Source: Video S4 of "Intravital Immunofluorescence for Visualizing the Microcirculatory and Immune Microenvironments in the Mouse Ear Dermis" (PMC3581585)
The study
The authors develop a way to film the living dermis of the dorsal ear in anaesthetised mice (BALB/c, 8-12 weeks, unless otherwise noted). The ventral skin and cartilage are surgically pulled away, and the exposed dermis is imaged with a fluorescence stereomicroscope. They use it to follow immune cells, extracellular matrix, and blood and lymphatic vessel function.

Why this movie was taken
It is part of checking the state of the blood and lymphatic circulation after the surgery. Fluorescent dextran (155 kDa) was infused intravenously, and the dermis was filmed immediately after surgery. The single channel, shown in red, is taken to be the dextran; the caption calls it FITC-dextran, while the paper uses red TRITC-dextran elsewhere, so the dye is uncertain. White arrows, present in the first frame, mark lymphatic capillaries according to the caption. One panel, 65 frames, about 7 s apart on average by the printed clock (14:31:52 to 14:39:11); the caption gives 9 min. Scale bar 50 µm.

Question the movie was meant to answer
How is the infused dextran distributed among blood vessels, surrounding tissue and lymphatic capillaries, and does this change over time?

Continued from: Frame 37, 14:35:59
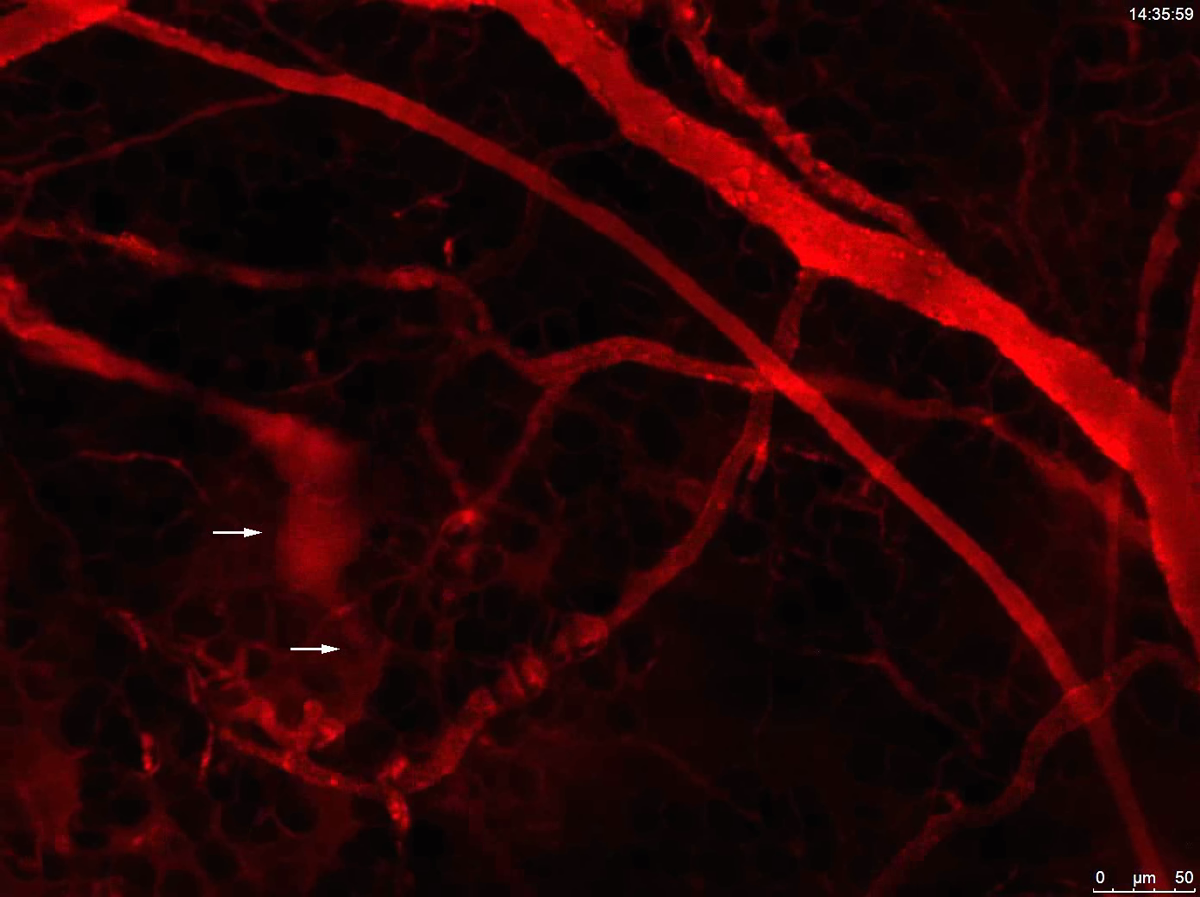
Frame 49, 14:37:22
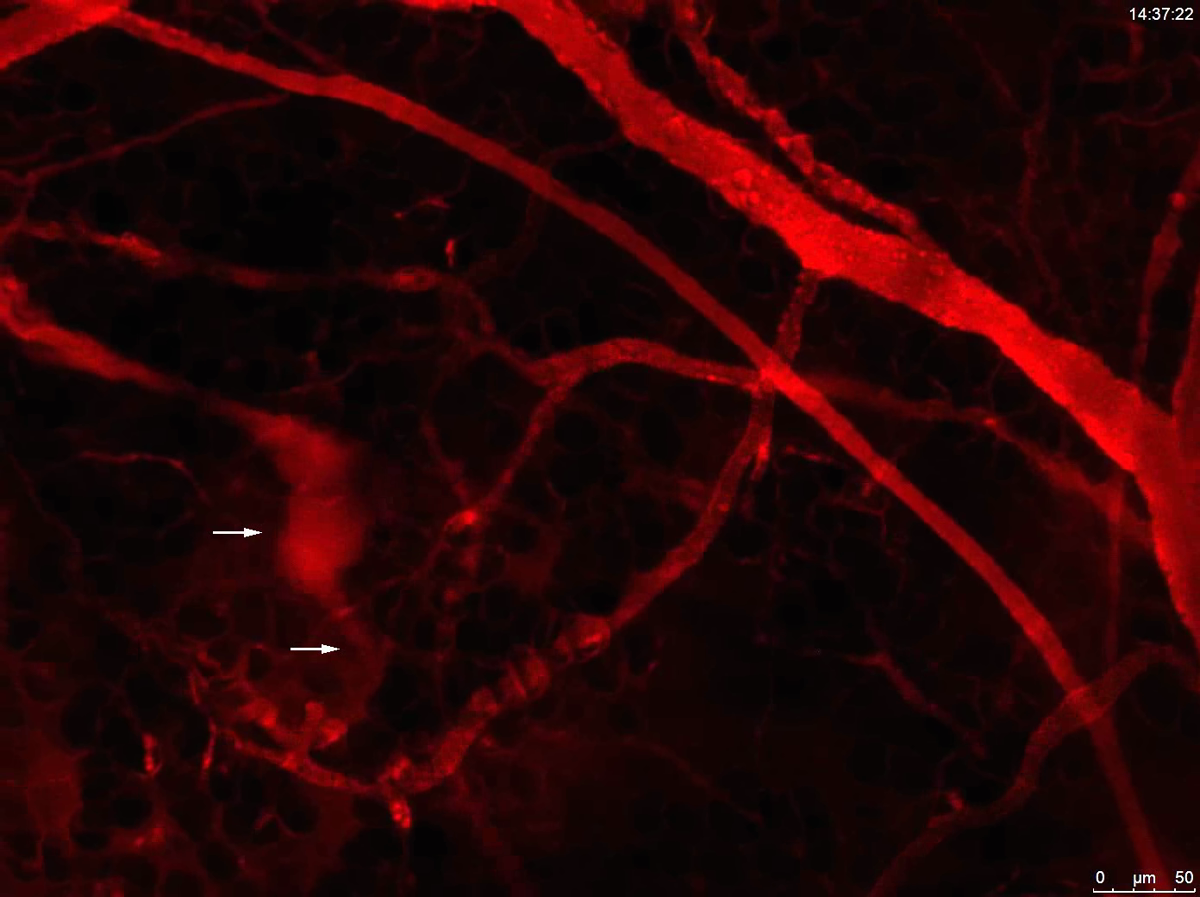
The lymphatic capillary is still concentrating dextran in the segment beside the upper arrow. The part below the waist is about a quarter brighter, with much of the gain present by 14:36:54, whereas the part above the waist peaked around 14:36:30-14:37:00 and now holds level. The waist has kept its place and width throughout. A real narrowing is likely: a valve-like fold, or an indentation by the fine blood capillary crossing there. Active pumping is not shown, and true lymphatic capillaries generally lack muscle.

Beyond the lower blood capillary, the narrow extension now reaches toward and past the lower arrow, so labelled lymph is getting through. The blurred band beyond the curving blood branch has also strengthened along its length, which supports a deeper continuation filling downstream, although the link between the two is hidden.

The one-sided haze between the waist and the beaded vessel has grown further, while the opposite side of the column and the adipocyte-bordering haze near the lower arrow show no clear gain. The short capillary segment left of that arrow has darkened again. The rounded profiles in the broad venule stay in place, and the blood vessels remain strongly labelled.

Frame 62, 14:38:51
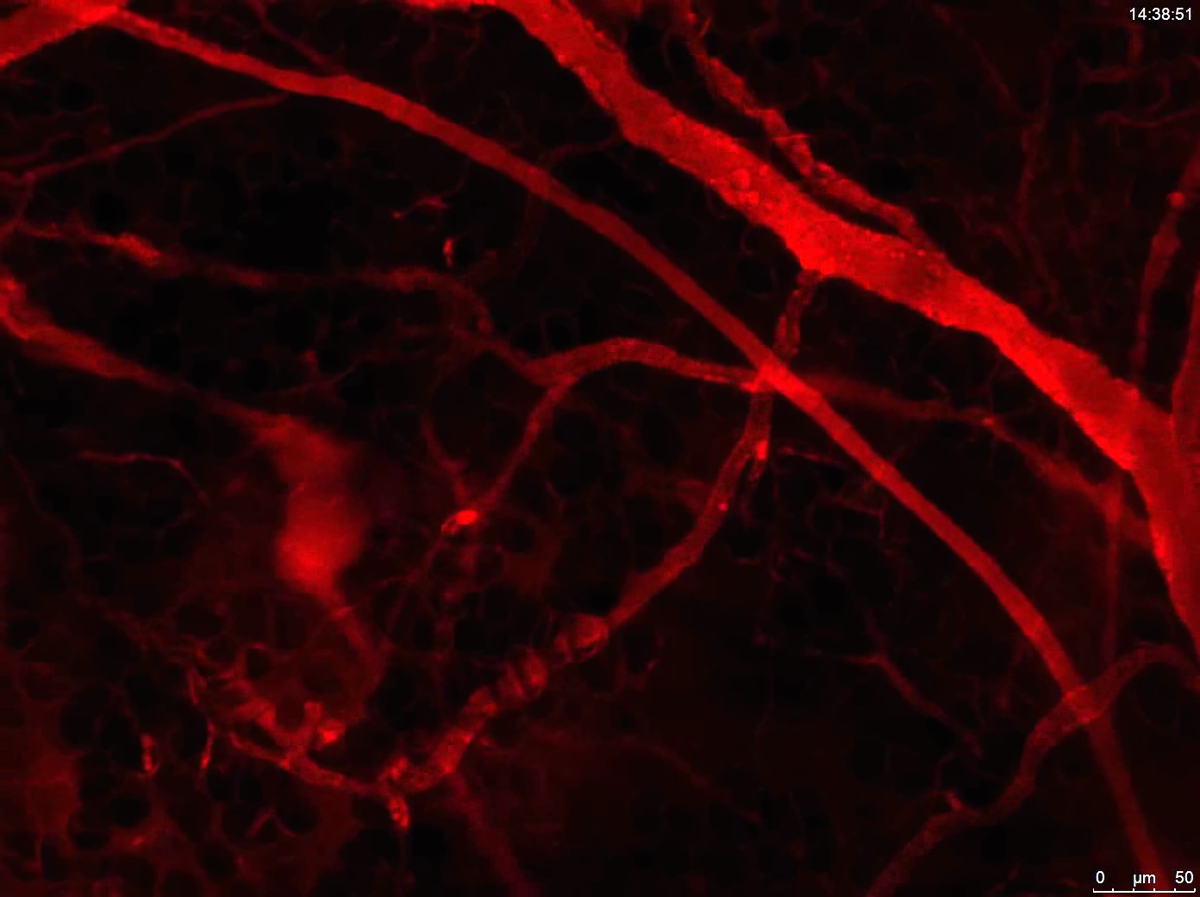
The lymphatic capillary is now passing dextran farther along its lumen. Past the fine blood capillary that crosses its lower end, what was a faint band now reads as a tube about 10 µm wide running through the site of the lower arrow. The broad band beyond the curving blood branch has strengthened too, most in its far part, so it is probably the deeper continuation of the lymphatic, although the link is not visible. Within the column, signal below the waist is up by about a tenth, while the part above it and the tapering vessel are dimmer. Labelled lymph has probably shifted downstream. A depth change may add to this, since some nearby blood vessels dim as well and the tapering vessel's far end stays relatively bright. The waist is at most a partial resistance, not a block.

The one-sided haze beside the waist now extends to the beaded vessel and is still rising, so either a deeper side branch is filling or some tracer is leaving the lymphatic there. One bead in that vessel is brighter and more compact but stays in place, favouring trapped plasma or a dextran-holding cell over flowing blood. The large vessels stay strongly labelled and haze elsewhere shows no clear gain.

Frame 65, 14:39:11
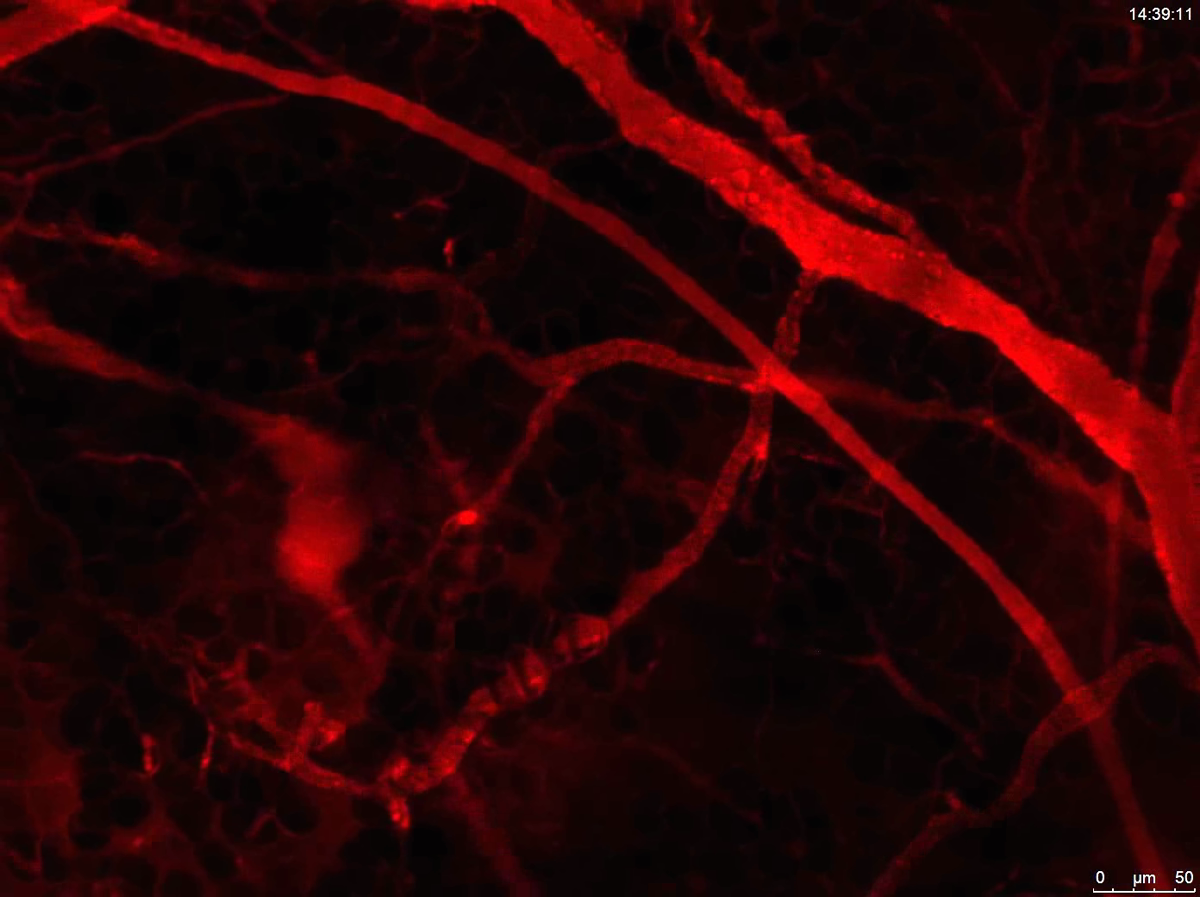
The lymphatic capillary holds its dextran almost unchanged over these last 20 seconds. The broad column beside the upper arrow, its waist, the narrow tube past the crossing blood capillary and the deeper band beyond keep their outline and balance of signal. The downstream shift of the preceding minutes has therefore slowed to near a standstill; lymph here is probably moving slowly or intermittently.

Blood vessels behave differently from one another. In the branch below the arteriole crossing, a small bright fleck present at 14:38:51 is gone seven seconds later, consistent with a labelled particle or cell carried off by flow. The rounded profiles in the broad venule stay put, as expected of adherent or wall cells, and so does the bright bead beside the lymphatic.

Over the whole movie, blood vessels retain most of the tracer and one lymphatic fills in sequence within a tubular outline. The haze around the adipocyte-like cells shows no rise; the one exception is the diffuse signal that grew on one side of the waist, which may be a deeper branch or a local leak. This supports lymphatic uptake and transport after surgery, although the entry site lies unseen.

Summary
The dermal blood vessels carry the dextran in plasma, while lymphatics take up what escapes and drain it. At 14:31:52 the tracer was mainly in blood vessels, and the arrowed lymphatic barely differed from the haze. A tapering vessel leading toward it was already labelled and is probably part of the same lymphatic. Filling was under way from the first seconds: this vessel and a patch beyond its end brightened in every early frame. The front rounded the bend, reached the upper arrow at about 14:32:33 and the column's lower end at about 14:33:20. The column then brightened mostly in place, with a waist of constant position. A narrow tube began to label beyond it from about 14:33:40 and was clear by 14:38:51. A deeper band farther along the same line appeared from about 14:35:10 and kept gaining. Late on, the part above the waist dimmed while the part below reached its strongest signal; by 14:39:11 little was changing. The large blood vessels stayed strongly labelled and the adipocyte-bordering haze showed no gain, but a diffuse signal grew on one side of the waist.

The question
The movie answers partly. It shows clearly that the distribution changes: blood vessels hold most of the dextran throughout, while one lymphatic goes from almost unlabelled (14:31:52) to filled (14:33:41, 14:37:22, 14:39:11). Labelling starts later the farther along the vessel one looks, from the tapering vessel through the column to the deeper band. If these are one vessel, the front covered about 260 µm in just over three minutes, a little over 1 µm per second on average. This order and the tubular outline favour transport along a lumen, from the tapering vessel toward the deeper band, over a local leak; diffusion could help over short stretches. Most surrounding tissue shows no gain, but small leakage, depth shifts and saturated large vessels limit that judgement, and the signal beside the waist could be tissue. The entry site is out of view, so tracer could have crossed lymphatic endothelium normally or entered a vessel torn by surgery. Without a lymphatic marker or an unoperated control, normal function is not proved.

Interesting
The lymphatic keeps a waist, about 25 µm against roughly 33 µm beside it, and its wide column empties into a tube only about 10 µm across. Either could be a valve site, which would suggest a pre-collector rather than a true capillary; the waist could also be an indentation by the crossing blood capillary. Confidence is high that the waist is stable, low for a valve. LYVE-1, Prox1 and integrin-α9 staining would test it.

The lower column ends brighter than the vessel visibly feeding it. A thicker or better-focused lumen is the simplest reason, and depth drift may explain part of the feeder's late dimming; tracer build-up behind the narrow outlet, or water loss, is possible. Confidence in a true concentration rise is low. Z-stacks with a second dextran of different size would help.

The signal beside the waist spread outward from the column on one side only and reached the beaded vessel. A deeper side branch or a leak through the lymphatic wall both fit; optical sections with a wall marker would separate them.

One bead in that vessel brightens and becomes compact in place, while its neighbours fade. It may be plasma trapped in a stalled capillary, or a perivascular macrophage taking up dextran; in the mouse ear such cells capture dextran from blood through CD206, becoming visible within the first hours (PMC4961461), so a gain within minutes would be early. I am fairly sure that it stays put, but unsure of its identity. Labelling CD31, platelets and macrophages (F4/80 or CD206), with fast imaging of flow, would separate these.

